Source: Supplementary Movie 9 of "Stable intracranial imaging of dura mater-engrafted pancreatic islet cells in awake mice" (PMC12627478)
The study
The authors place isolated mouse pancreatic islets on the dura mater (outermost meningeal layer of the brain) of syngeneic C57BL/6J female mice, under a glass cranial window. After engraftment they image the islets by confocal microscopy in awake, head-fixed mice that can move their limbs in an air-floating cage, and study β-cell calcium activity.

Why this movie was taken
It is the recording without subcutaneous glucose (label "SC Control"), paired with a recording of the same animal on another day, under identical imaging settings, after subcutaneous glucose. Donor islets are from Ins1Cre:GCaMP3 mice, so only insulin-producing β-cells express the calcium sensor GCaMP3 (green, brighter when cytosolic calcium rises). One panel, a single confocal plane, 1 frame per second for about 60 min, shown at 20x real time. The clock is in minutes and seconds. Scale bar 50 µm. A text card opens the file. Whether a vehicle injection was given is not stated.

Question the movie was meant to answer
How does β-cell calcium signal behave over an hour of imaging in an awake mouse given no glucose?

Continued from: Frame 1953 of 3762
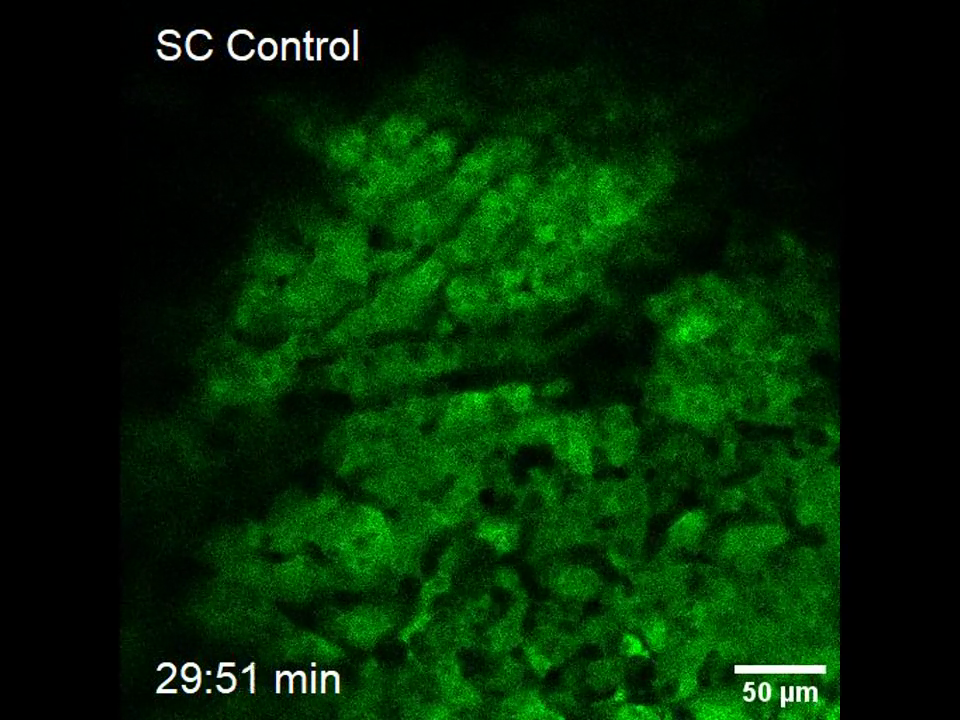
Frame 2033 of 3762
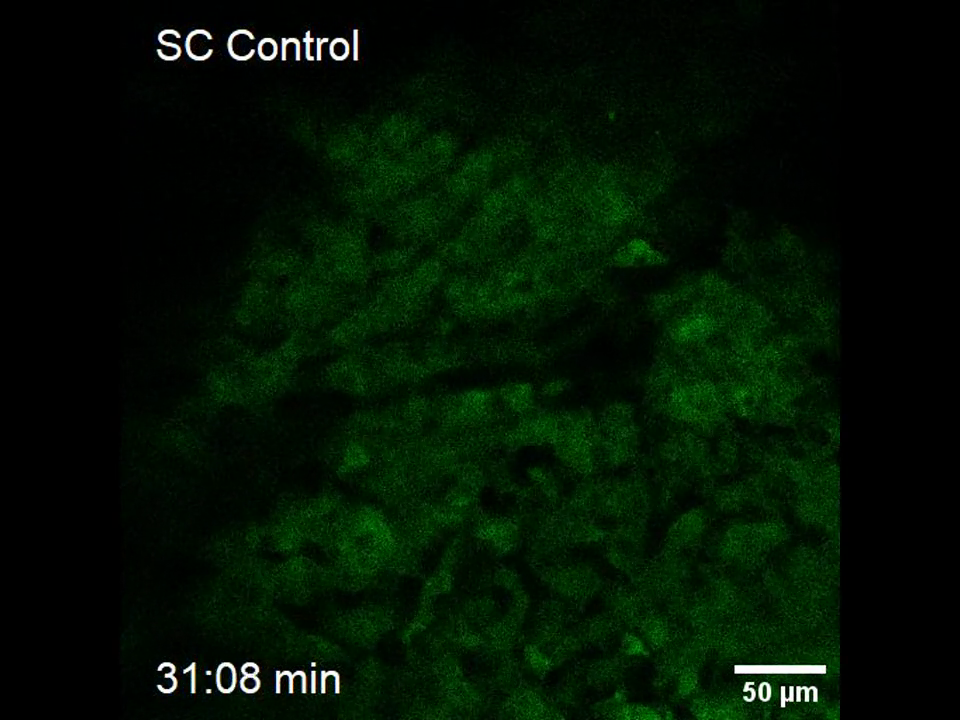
The β-cells end another active phase and rest. GCaMP3 signal is still high throughout at 30:05, has dropped in every region by 30:19, and stays near baseline through 31:08. The fall is fast but not simultaneous: at 30:12 the upper region and side lobe are already low, while many β-cells below the cleft are still near their peak. The offset of several seconds is like that of other cycles, so coupling keeps repolarisation loosely aligned and the upper side leads this time. A rise at 31:08, two minutes after the last onset, is at most just beginning.

The upper margin cell is faint at 30:33, bright by 30:40 and still bright at 31:08, while its neighbours rest, so lost illumination cannot explain their dimness. Its last three firings fell in quiet phases, yet it fired at 11:25 and 17:36 among active neighbours, and its gaps vary from under two to over three minutes while the tissue holds near two. An independent, weakly coupled oscillator therefore fits better than a fixed offset from its neighbours.

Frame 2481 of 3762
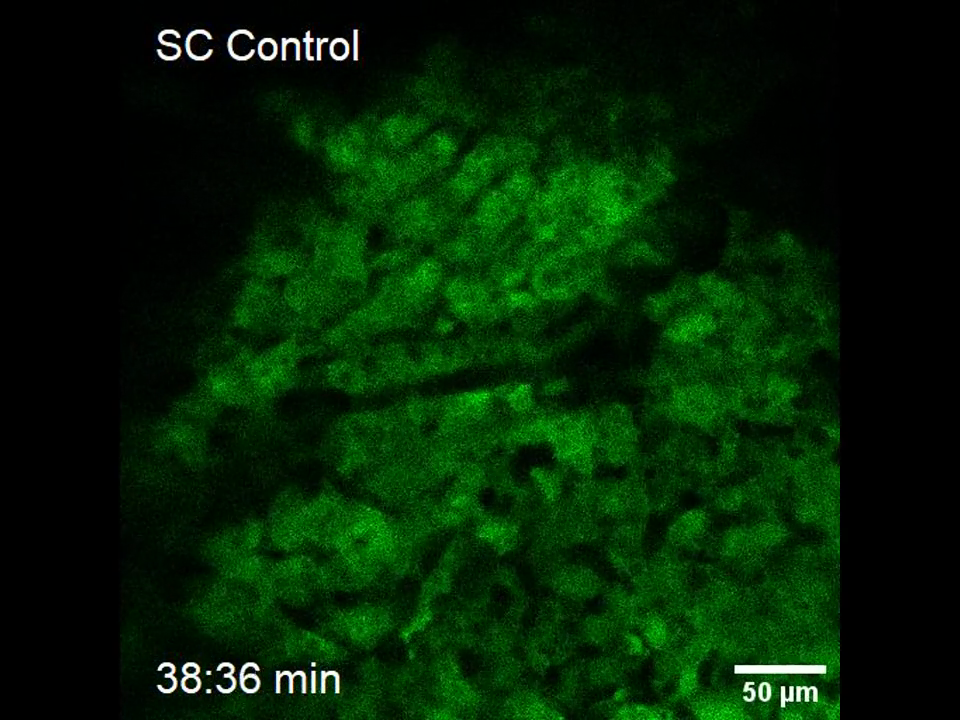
The β-cells fire five bursts in this stretch, faster than before, so the rhythm persists past 38 minutes without added glucose. Onsets fall near 31:23, 32:58, 34:33, 35:50 and 37:46, at intervals of about 95, 95, 80 and 115 s, so the pacemaker speeds up and then relaxes. Before the 34:33 burst, brief rises at 34:10 and 34:24 sputter out above the cleft and in the side lobe, while the β-cells far below it climb steadily and recruit the others only after 34:38. Coupling may have been too weak, or the upper cells too little primed by metabolism, to carry the first attempts.

GCaMP3 signal is already falling at 36:37, when the upper β-cells are nearly quiet and the deeper cells remain raised. It is low near 37:26, climbs steeply by 37:54 and stays high from 38:08 to 38:36. The deep cells again rise first, so the upper region leads the switch-off only.

The upper margin cell fires at 33:07, near 36:23 and from 38:22, each time among active neighbours. Its timing has moved from the quiet to the active phase, which supports a weakly coupled rhythm drifting against the tissue's.

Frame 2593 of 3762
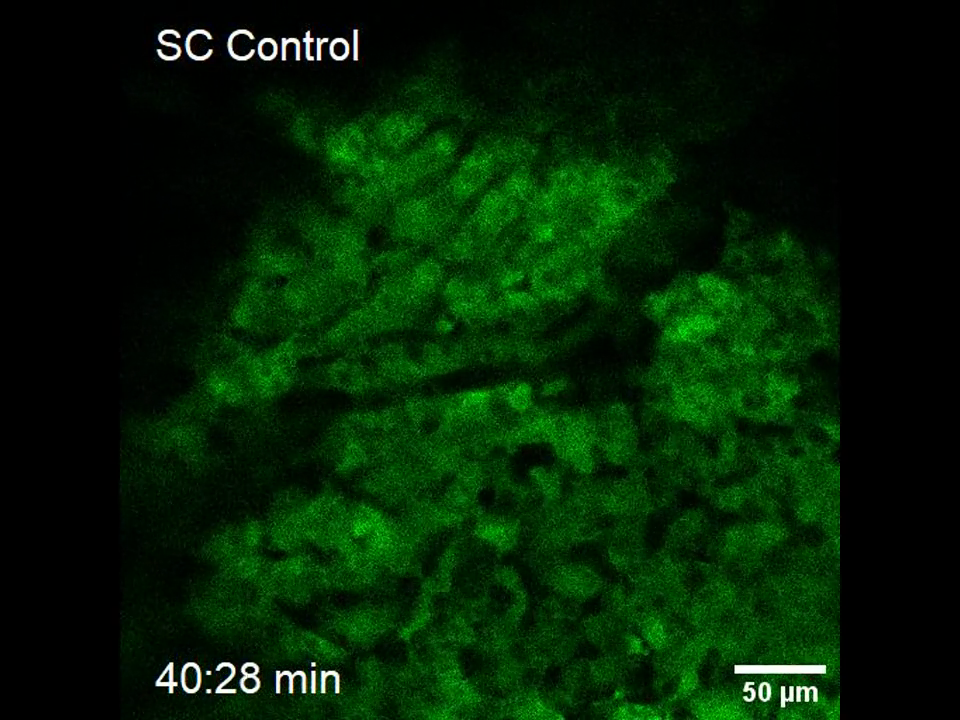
The β-cells switch off, rest and fire again, keeping their roughly two-minute rhythm past 40 minutes without added glucose. GCaMP3 signal falls in every region between 38:36 and 38:57, stays near baseline at 39:18 and 39:32, is raised throughout by 39:53 and peaks in the upper region around 40:14. The drop is mostly complete by 38:43, with the flank below the cleft a few seconds later, which suggests closely aligned repolarisation.

The side lobe runs late at the top of the new cycle: its β-cells nearest the upper region are still brightening at 40:28, as the upper cells begin to ease. The same lag appeared at 21:13–21:27, so the lobe now often trails, despite rising early at 12:56. Sparse connexin 36 contact across the unlabelled gap beside it, or a slightly different metabolic phase, could explain this.

The upper margin cell is still bright at 38:43 as its neighbours switch off, then fades by about 38:57 and stays dim through the rest, consistent with a rhythm that drifts against theirs.

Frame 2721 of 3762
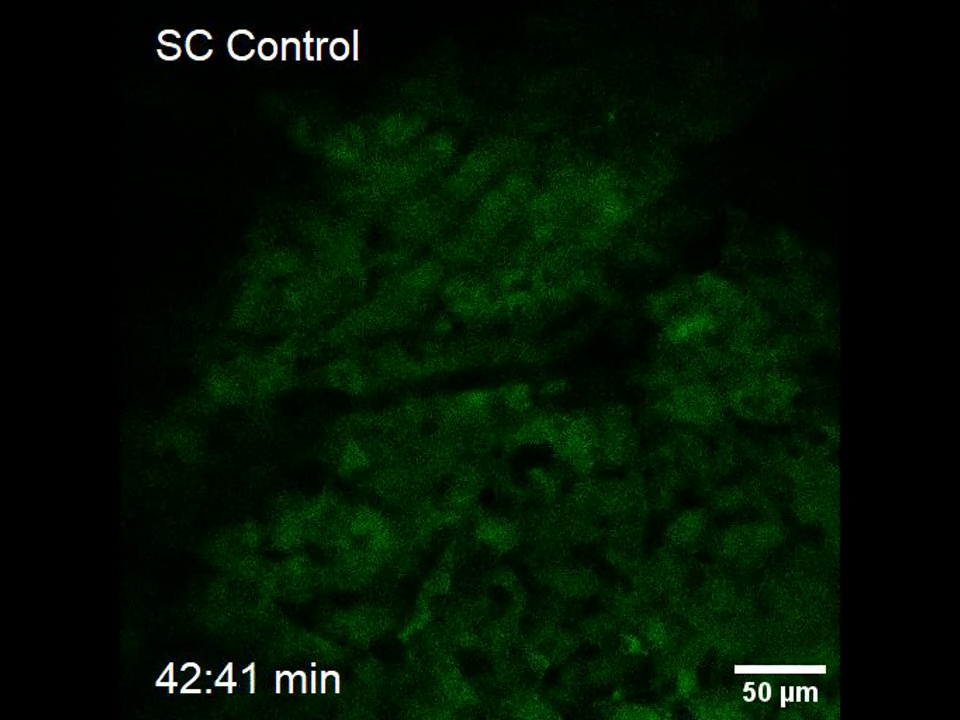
The β-cells switch off, rest and complete another calcium cycle without added glucose. GCaMP3 signal drops in every region between 40:28 and 40:49, with the late-peaking side lobe a few seconds behind, stays low at 41:10, begins to rise by 41:31, is high in most regions at 41:52 and is near baseline again by 42:41. This onset comes just under two minutes after the last, so glucose-driven metabolic pacing remains the likeliest source.

The lobe trails at onset: it flickers at 41:31, returns to baseline at 41:38 and is only half raised at 41:52, when the β-cells farthest below the cleft and the upper flank are near their peak. Its first response may have been too weak to sustain itself until more neighbours were active. At 42:20 the upper β-cells and lobe have dimmed further than many below the cleft, as at 11:53 and 18:04, so the late-starting lobe has the shorter active phase.

The upper margin cell is bright from about 40:49 to 41:17, then gone by 41:31 as its neighbours begin to rise. It fired among active neighbours in its previous burst, so a drifting rhythm explains this firing at rest without any release from inhibition.

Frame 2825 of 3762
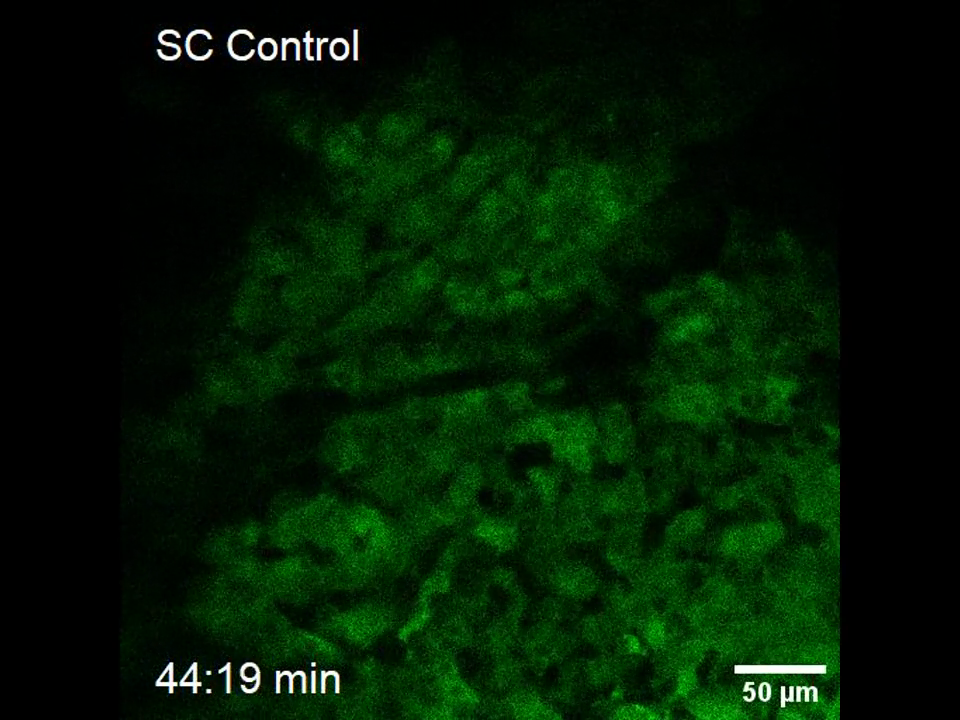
The β-cells rest and then fire another calcium cycle, still without added glucose. GCaMP3 signal is low from 42:41 to 43:16, raised throughout by 43:30 and high at 43:44–44:05. This onset comes about two minutes after the last, as expected of a steady metabolic pacemaker.

The upper flank far from the side lobe is ahead at 43:23, closely followed by the cells farthest below the cleft; the upper region and lobe rise together, and the flank below the cleft climbs last. By 44:19 the upper cells have dropped sharply and many below the cleft remain raised. The upper flank leads both onset and decline here, which suggests a phase offset across loosely coupled tissue, although a slight focus shift at 44:19 may exaggerate it.

The upper margin cell brightens at 43:16, persists at 43:30, fades by 43:44 and is gone by 44:05. This firing begins before its neighbours and ends among them, an overlap expected if two unequal rhythms slide past each other. It is unlikely to be the required trigger, since most cycles begin without it.

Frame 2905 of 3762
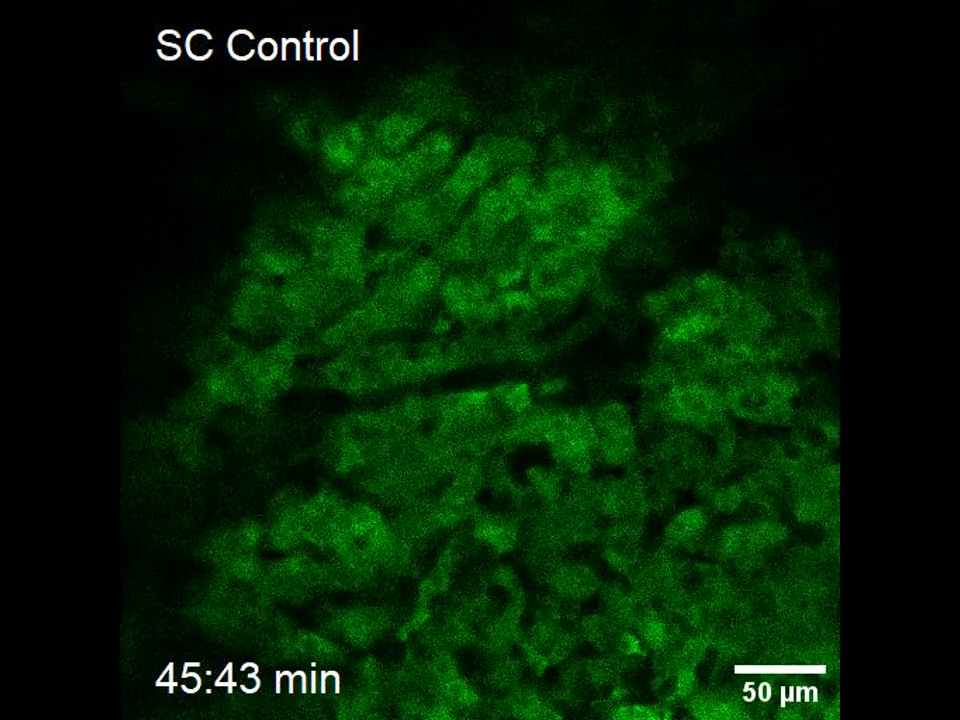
The β-cells finish one cycle, rest and fire again, with the new rise spreading from deep below the cleft and the far upper flank to the upper region and side lobe. GCaMP3 signal drops below the cleft by 44:33, following the upper cells, and is lowest near 45:01. The tissue keeps dimming with stable cell outlines, so the upper region's early drop at 44:19 was probably a real calcium fall more than a focus shift.

At 45:08 the cells farthest below the cleft are already rising and the lobe flickers, but by 45:15 the lobe and upper region are back at baseline while the deep cells and the upper flank climb. The upper cells are strongly active by 45:29, and the lobe catches up around 45:43. Onset again comes just under two minutes after the last. Crossing about 200 µm from the deep cells to the lobe takes nearly 20 s, roughly 10 µm per second, below the 20–200 µm per second reported for calcium waves in other islets [PMC3554663], so a gradient in metabolic phase, loosely tied by coupling, may explain it better.

A small cell on the flank below the cleft brightens early with the deep cells; the upper margin cell does not stand out.

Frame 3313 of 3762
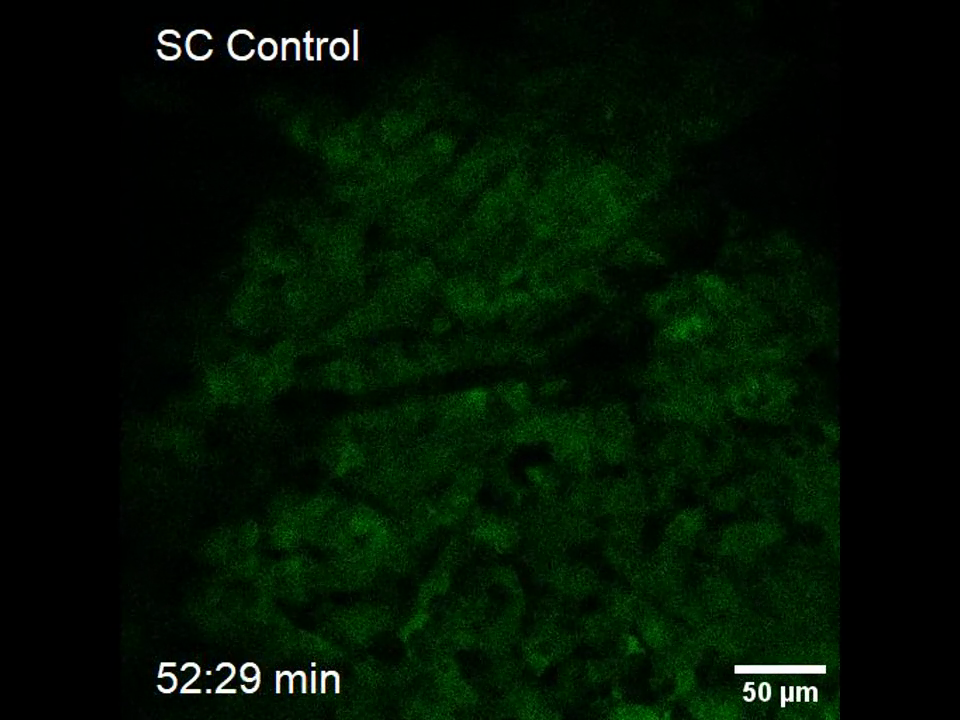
The β-cells keep the same rhythm past 52 minutes without added glucose, with further bursts rising near 46:57 and 48:45. GCaMP3 signal is low at 50:30, raised throughout by 50:58, highest near 51:33 and much lower everywhere by 51:47. It still rests at baseline at 52:29. Intervals here run from about 95 to 135 s. Timing has not run down, but peaks are now roughly a fifth to a quarter lower than in the first 15 minutes and the resting signal about a tenth lower. Sensor bleaching or slow movement of the focal plane could produce this as well as weaker calcium entry.

At 50:44 a cell on the cleft's lower edge brightens within a faint rise across much of the tissue. That rise dies away by 50:51 except in the β-cells far below the cleft, which climb on alone and precede the upper region by about 10–15 s. They are probably the more excitable cells, although leading does not show that they trigger the rest.

At 51:40 the side lobe and the upper cells next to it have already dropped while the far flank and the cells below the cleft stay active; all are low by 51:47. The upper margin cell fires near 47:14 and 49:55.

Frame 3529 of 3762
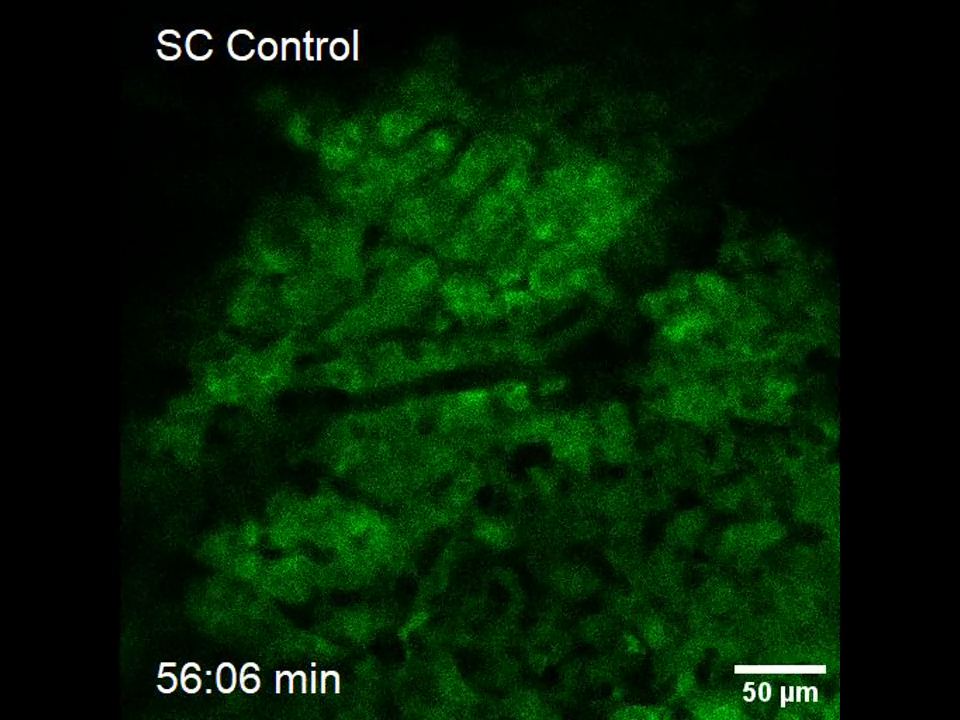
The β-cells rest and then fire another full calcium cycle, so the unstimulated rhythm persists past 55 minutes. An earlier burst in this stretch rises near 52:50 and ends by about 53:40. GCaMP3 signal is low at 54:07 and sinks slightly further by 54:35, as if pumps were still clearing calcium. Every region is strongly active by 55:24. The last two intervals are about 110 and 140 s, so the metabolic pacemaker still averages about two minutes.

The β-cells farthest below the cleft lead: they are a third of the way up at 54:56 and more than half at 55:03, when the upper region and side lobe have flickered and returned to baseline. The upper flank follows by 55:10, and the upper region and lobe only near 55:17. This repeats the order seen near 45:15 and suggests a phase gradient loosely tied by coupling. By 56:06 the deep cells have dimmed while the upper cells and lobe remain active, probably because the cells that started first also repolarise first.

The upper margin cell fires near 52:50 and again near 55:45, both times alongside its neighbours' bursts.

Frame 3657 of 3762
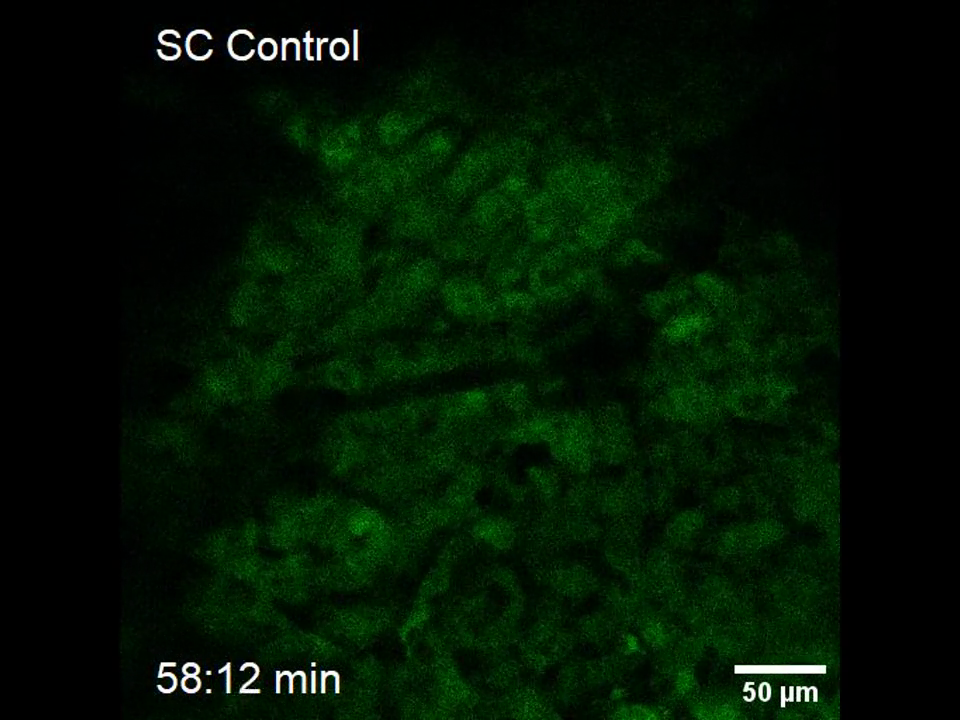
The β-cells switch off, rest and fire once more, so the rhythm without added glucose persists into the last minutes of the hour, but recruitment is now slow. GCaMP3 signal falls in every region by 56:27 and is lowest near 56:48. From 57:02 to 57:23 the β-cells farthest below the cleft climb steadily to near their peak, while the upper region, the flank and the side lobe show only brief partial rises, some fading between one sample and the next. The lobe and the cleft's lower edge follow by 57:30, and the upper region is not half raised until about 57:38. All regions are high at 57:51 and low again by 58:19.

The deep cells therefore lead by about 25 s, the same order as the previous cycle but with a wider gap. Their drive may be the more sustained, while the upper cells need longer to reach threshold or receive less current through coupling. By 58:05 the deep cells are already low while the upper ones are at their peak, so the earliest to start are again the first to repolarise. Outlines stay similar, so focus movement is unlikely to create the order.

The upper margin cell stands out at 58:12–58:19 as its neighbours dim, and fades by 58:26.

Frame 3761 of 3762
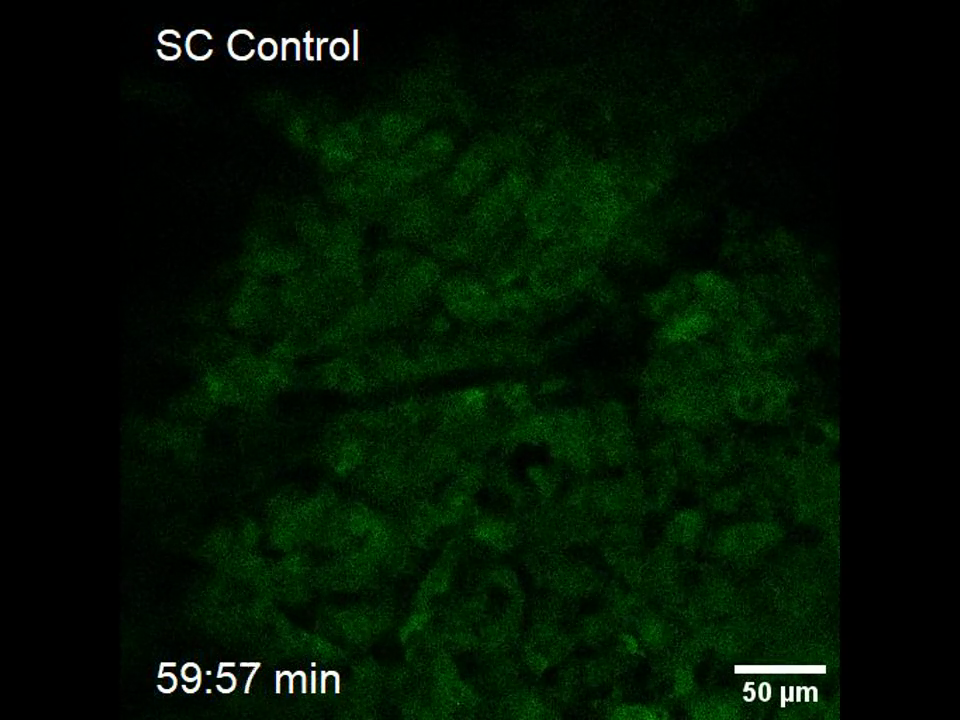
The β-cells farthest below the cleft finish one active phase, rest and fire again on schedule, but this time most of the tissue is not recruited. GCaMP3 signal is low at 58:47, climbs in the deep cells from 58:54 to nearly its usual peak by 59:22, and falls sharply by 59:36. Meanwhile the upper region, the far flank and the side lobe show only brief partial rises: the flank at 59:01, the upper region and lobe at 59:08, the far flank again at 59:15 and 59:29, the lobe at 59:22 and 59:36. They alternate in place and time, so a focus shift cannot explain them. Deep-cell onsets remain just under two minutes apart, which suggests that the local pacemaker holds while spread through the tissue fails, perhaps because the upper cells had fired late in the previous cycle and were still recovering.

Over the hour, the β-cells keep oscillating without added glucose, usually about every two minutes, with a lead most often from deep below the cleft. This control is therefore an active baseline, probably supported by circulating glucose. Added glucose would have to be judged by changes in cycle timing, active fraction, amplitude or synchrony, and insulin release remains unmeasured.

